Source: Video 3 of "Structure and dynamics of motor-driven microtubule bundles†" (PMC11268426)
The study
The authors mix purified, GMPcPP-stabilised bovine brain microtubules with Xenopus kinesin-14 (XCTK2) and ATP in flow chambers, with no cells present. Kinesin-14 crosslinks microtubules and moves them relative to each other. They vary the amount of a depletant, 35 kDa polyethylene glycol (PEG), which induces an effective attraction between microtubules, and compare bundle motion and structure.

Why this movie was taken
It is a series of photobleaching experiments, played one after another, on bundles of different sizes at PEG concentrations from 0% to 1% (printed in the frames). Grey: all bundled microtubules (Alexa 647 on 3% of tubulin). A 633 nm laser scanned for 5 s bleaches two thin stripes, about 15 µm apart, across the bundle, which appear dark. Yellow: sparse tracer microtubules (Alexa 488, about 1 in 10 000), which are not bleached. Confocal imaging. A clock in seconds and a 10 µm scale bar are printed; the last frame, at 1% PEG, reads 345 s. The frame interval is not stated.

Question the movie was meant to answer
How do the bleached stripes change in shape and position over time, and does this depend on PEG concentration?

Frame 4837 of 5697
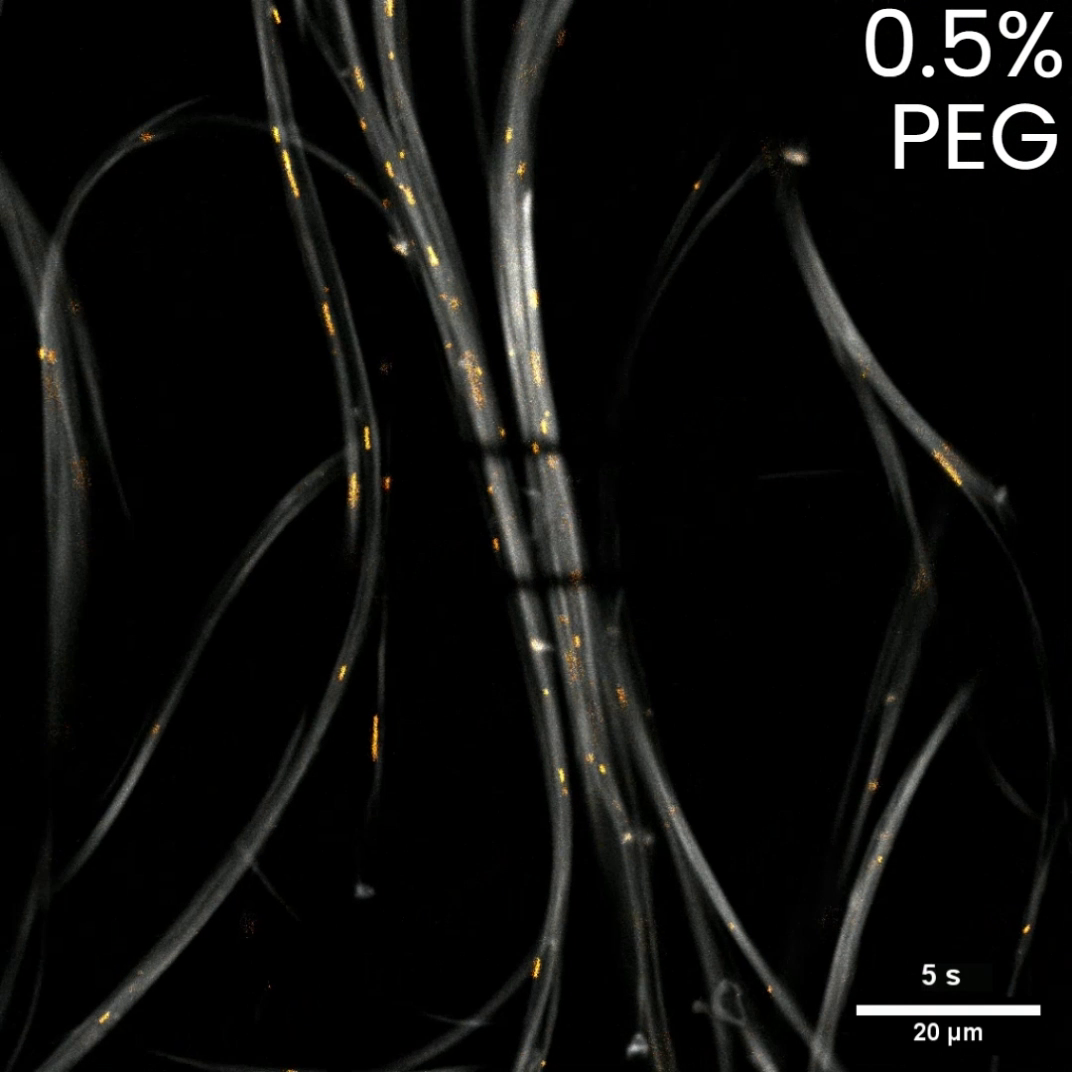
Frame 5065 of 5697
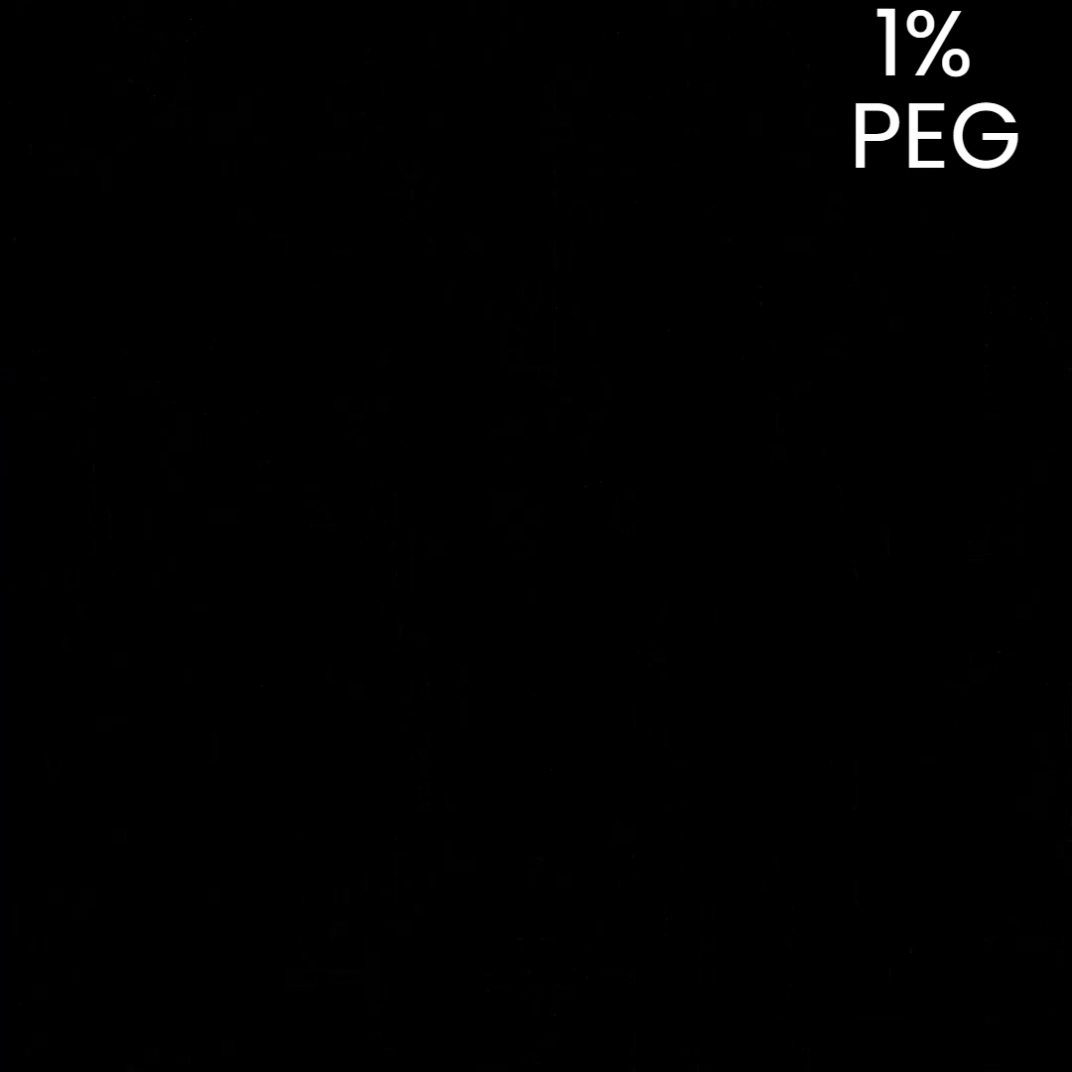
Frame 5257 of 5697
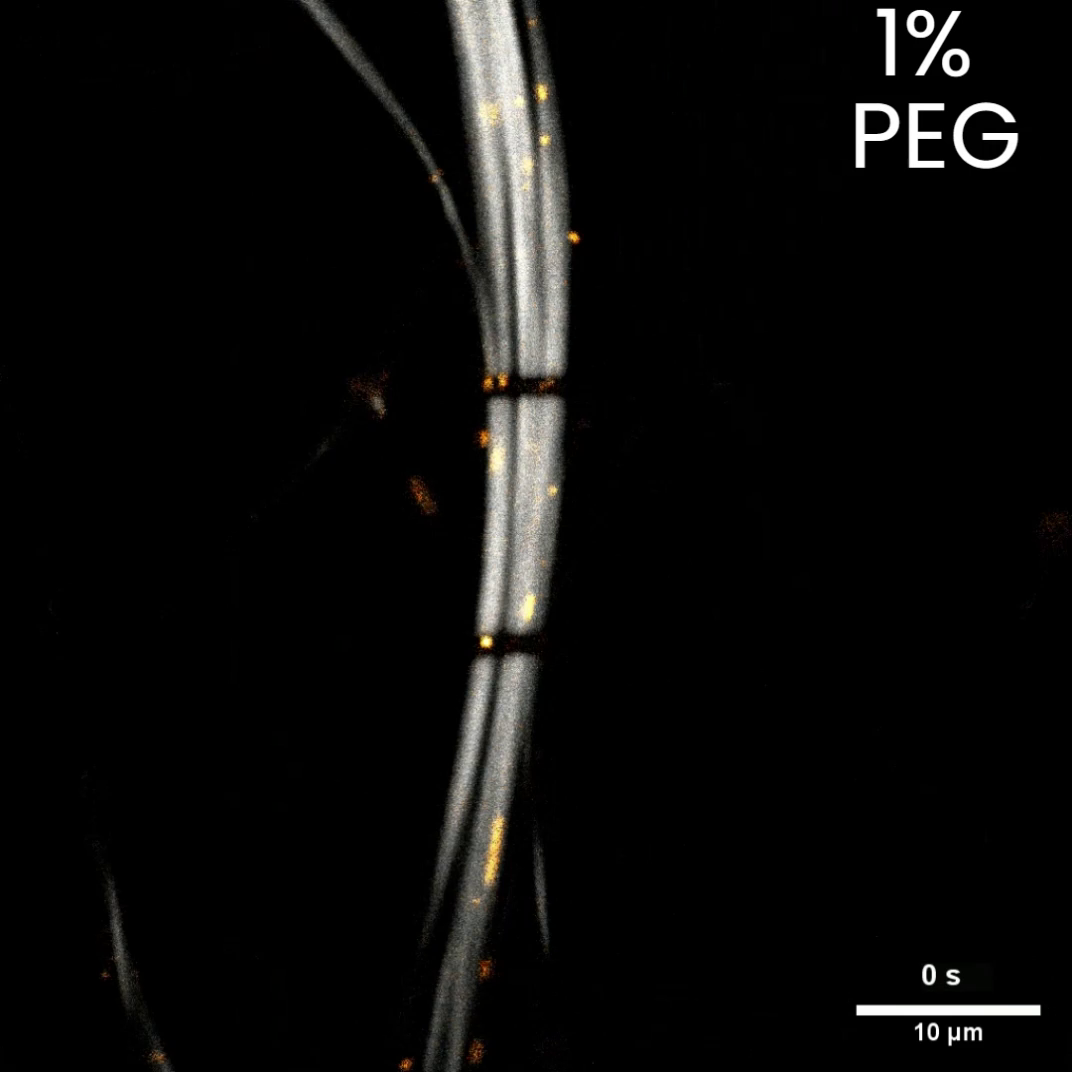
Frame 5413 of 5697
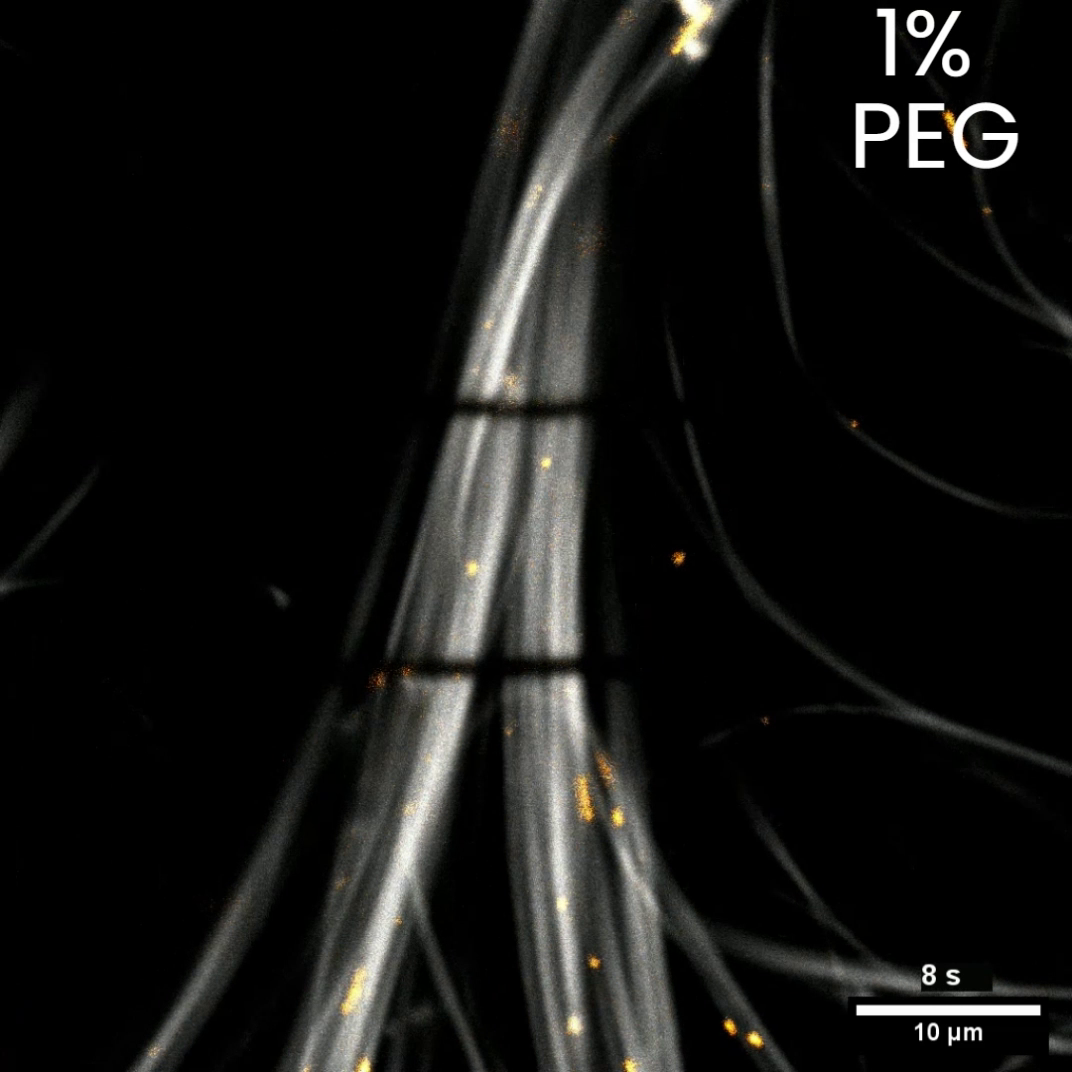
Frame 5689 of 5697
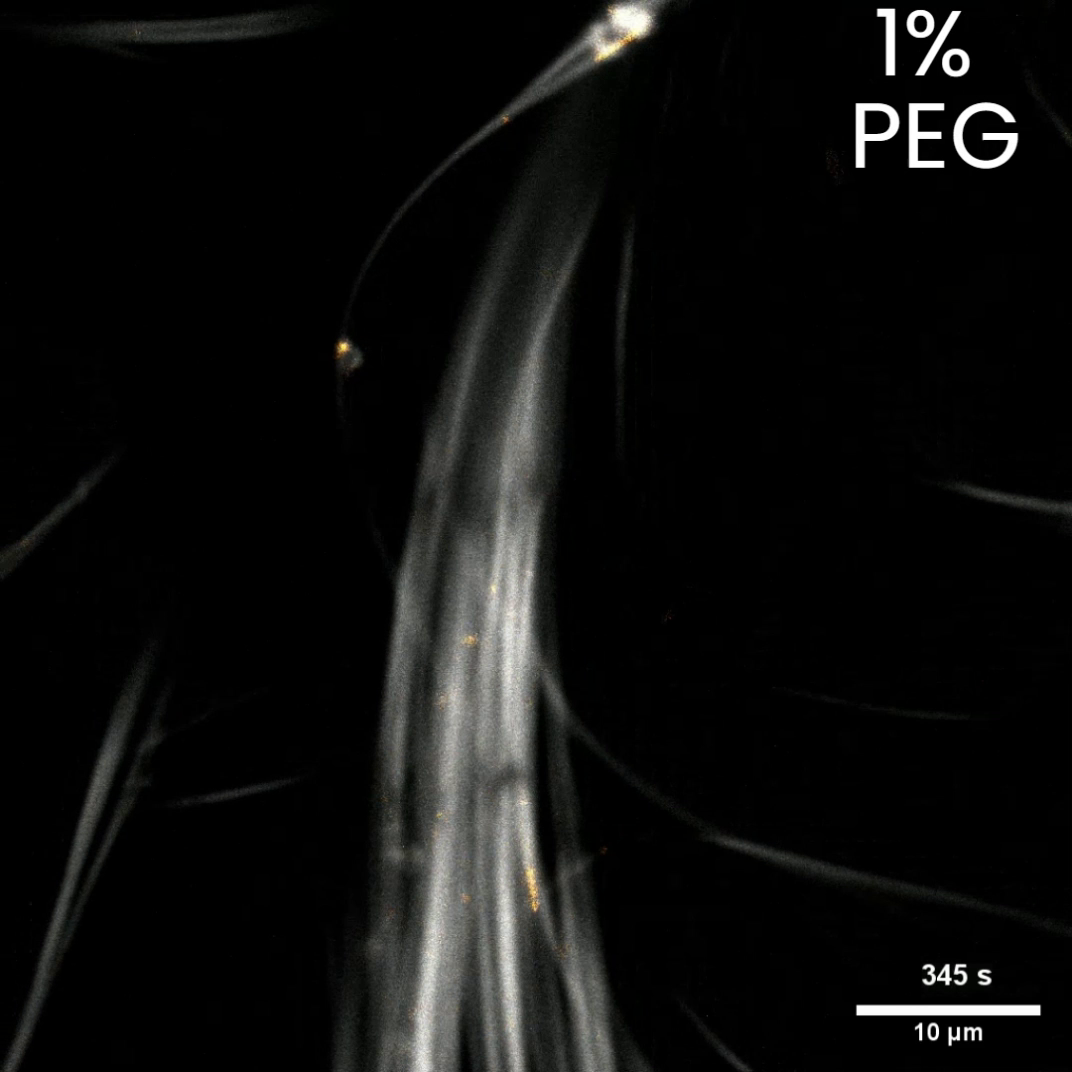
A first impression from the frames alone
A strand extends markedly although its stripes do not split. Seen: stripes remain single, yet tracers at the two stripes in the thinner strand separate from about 14.2 to 16.5 µm by 156 s, while the thicker strand lengthens much less. Established: antiparallel motor sliding extends bundles. Inference: if opposed filaments were mixed locally, stripes should split; extension without splitting suggests lengthwise polarity or packing domains that telescope past each other.

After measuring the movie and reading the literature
One microtubule strand slides out past its neighbour
In one tightly packed motor-driven microtubule bundle, two marks on a thin side strand move about 2.3 micrometres apart, mostly because the strand slides like a block along its thicker neighbour and pulls away from a dim tail at one short zone, rather than because it stretches evenly.

Not tested, stated first: no polarity label, no control for outside pulling, and no proof that the upper tracers belong to the same strand as the lower ones. The detailed claim rests on one strand.

Kinesin-14 slides microtubules past each other. With little depletant, bleached stripes split because opposed filaments move apart. At 1% PEG the paper reports stripes that broaden and move apart without splitting, and calls this telescoping, pure extension. The first reader noticed a thin strand in a 1% PEG bundle whose marks separate much more than those of its thick neighbour.

The numbers hold. Tracers at the thin strand's two stripes go from 14.3 to 16.6 µm in 168 s, along the curve or straight. The thick strand's stripes go from 14.2 to 15.1 µm, 5.1 nm/s, close to the published mean of about 4.5 nm/s. Tilt cannot account for it.

The word "extends" needs correcting. Intermediate tracers serve as a crude ladder: the lower 10 µm of the thin strand lengthens 9%, the top 3 µm 46%. Measured against the local material of the thick strand, all three tracers below the upper stripe slip by nearly the same distance, 1.67, 1.64 and 1.87 µm, at 11-12 nm/s. Both tracers at the upper stripe move less than 0.5 µm, in opposite senses. So the thin strand slides as a block while its marked top stays behind in a dim tail; apart from that it extends about like its neighbour. There the bleach mark is smeared, so "stripes remain single" is only loosely true: no stripe splits in two, but the thin upper stripe is not kept clear.

Evidence against a clean picture: the thick strand's own segments change by +5%, +11% and -5%; the thin strand loses 43% of its brightness, perhaps leaving focus; bundle bending may add a little apparent offset. The upper tracers may sit on a separate side strand, in which case no single strand extended so much.

Stripe steps between strands appear in 2 of 2 further clips measured: about 0.9 µm in 187 s at 1% PEG, and about 8 µm in 365 s between strands at 0.3% PEG, from approximate single-column profiles. Neither separate movie opened could test it.

Motor-driven shear between strands of different net polarity is inference. Lengthwise domains inside one strand are possible but not required.

The paper already owns extension without splitting. Its stripes are flattened across the bundle, and I saw no plot of strand slip. What is left is one worked example that two-stripe spacing on a strand can be mostly slip. A ladder of stripes on many strands, with polarity marks, would settle it.

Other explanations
1. Two strands, not one: a1/a2 sit on a peeling side strand, so the 14.3->16.6 µm is relative motion of two filament groups. For: a thin strand joins on the left above the stripe, a dim tail carries them, and they stay with the thick strand. About 0.5; it overlaps with the slip account and would remove the 'strand extends' claim.
2. Uniform extension of a homogeneous strand (Fig. 5C): contradicted by +46% over 3 µm beside +9% over 10 µm and by the constant slip of B, C, D. About 0.05 for the thin strand; approximate for the thick one.
3. Lengthwise polarity or packing domains telescoping inside one strand (first reader): one local zone fits, but polarity is unlabelled and lateral slip fits too. About 0.15.
4. Tilt or focus: needs about 30° and 8 µm depth, yet both stripes start sharp in one plane; arc equals chord within 0.1 µm. Below 0.05 for the separation; defocus may explain some dimming.
5. Passive pulling by flow or the network: not testable here; about 0.2 as the cause of the slip.
Rivals are not all exclusive.

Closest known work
Nearest: PMC11268426 (source, opened): same extension without splitting and telescoping idea. Left as new: one example where the two-stripe separation on a strand is mostly slip of the strand past its neighbour, localised at one zone.
PMC9730755 (passages read): kinesin-1/depletant bundles merging through sliding; relates variation between bundles to polarity composition; no stripes, no slip zones.
PMC4639704 (passages read): simulated motor bundles sort into two polarity domains with a transition zone; resembles the first reader's idea, theory only.
PMC11383436 (passages read): bleached grid in a contracting motor network, blur and advection; contractile, not an extensile bundle.
Refs 19 and 23 of the source (kinesin-14 sliding; telescoping 2D nematics) known only through its text; not found in searches.

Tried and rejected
Tilt: rejected (geometry; arc versus chord). Splice or scale error: clock and bar read; clip ends at 5401 as sampled. Whole-field photobleaching as cause of thin-strand dimming: rejected, thick strand holds brightness. Hidden splitting: profiles show broadening only, whereas averaged 0% PEG profiles visibly double; the automatic peak finder missed the second dip in most early 0% frames, so splits smaller than the stripe width are not excluded. Earlier statement that upper tracers do not follow the thin strand had not been measured; now measured. Video 4 patch tracking failed with a script error and gives no evidence either way. Automatic tracking lost tracers C, D, F, a2; completed by hand from detected peaks.

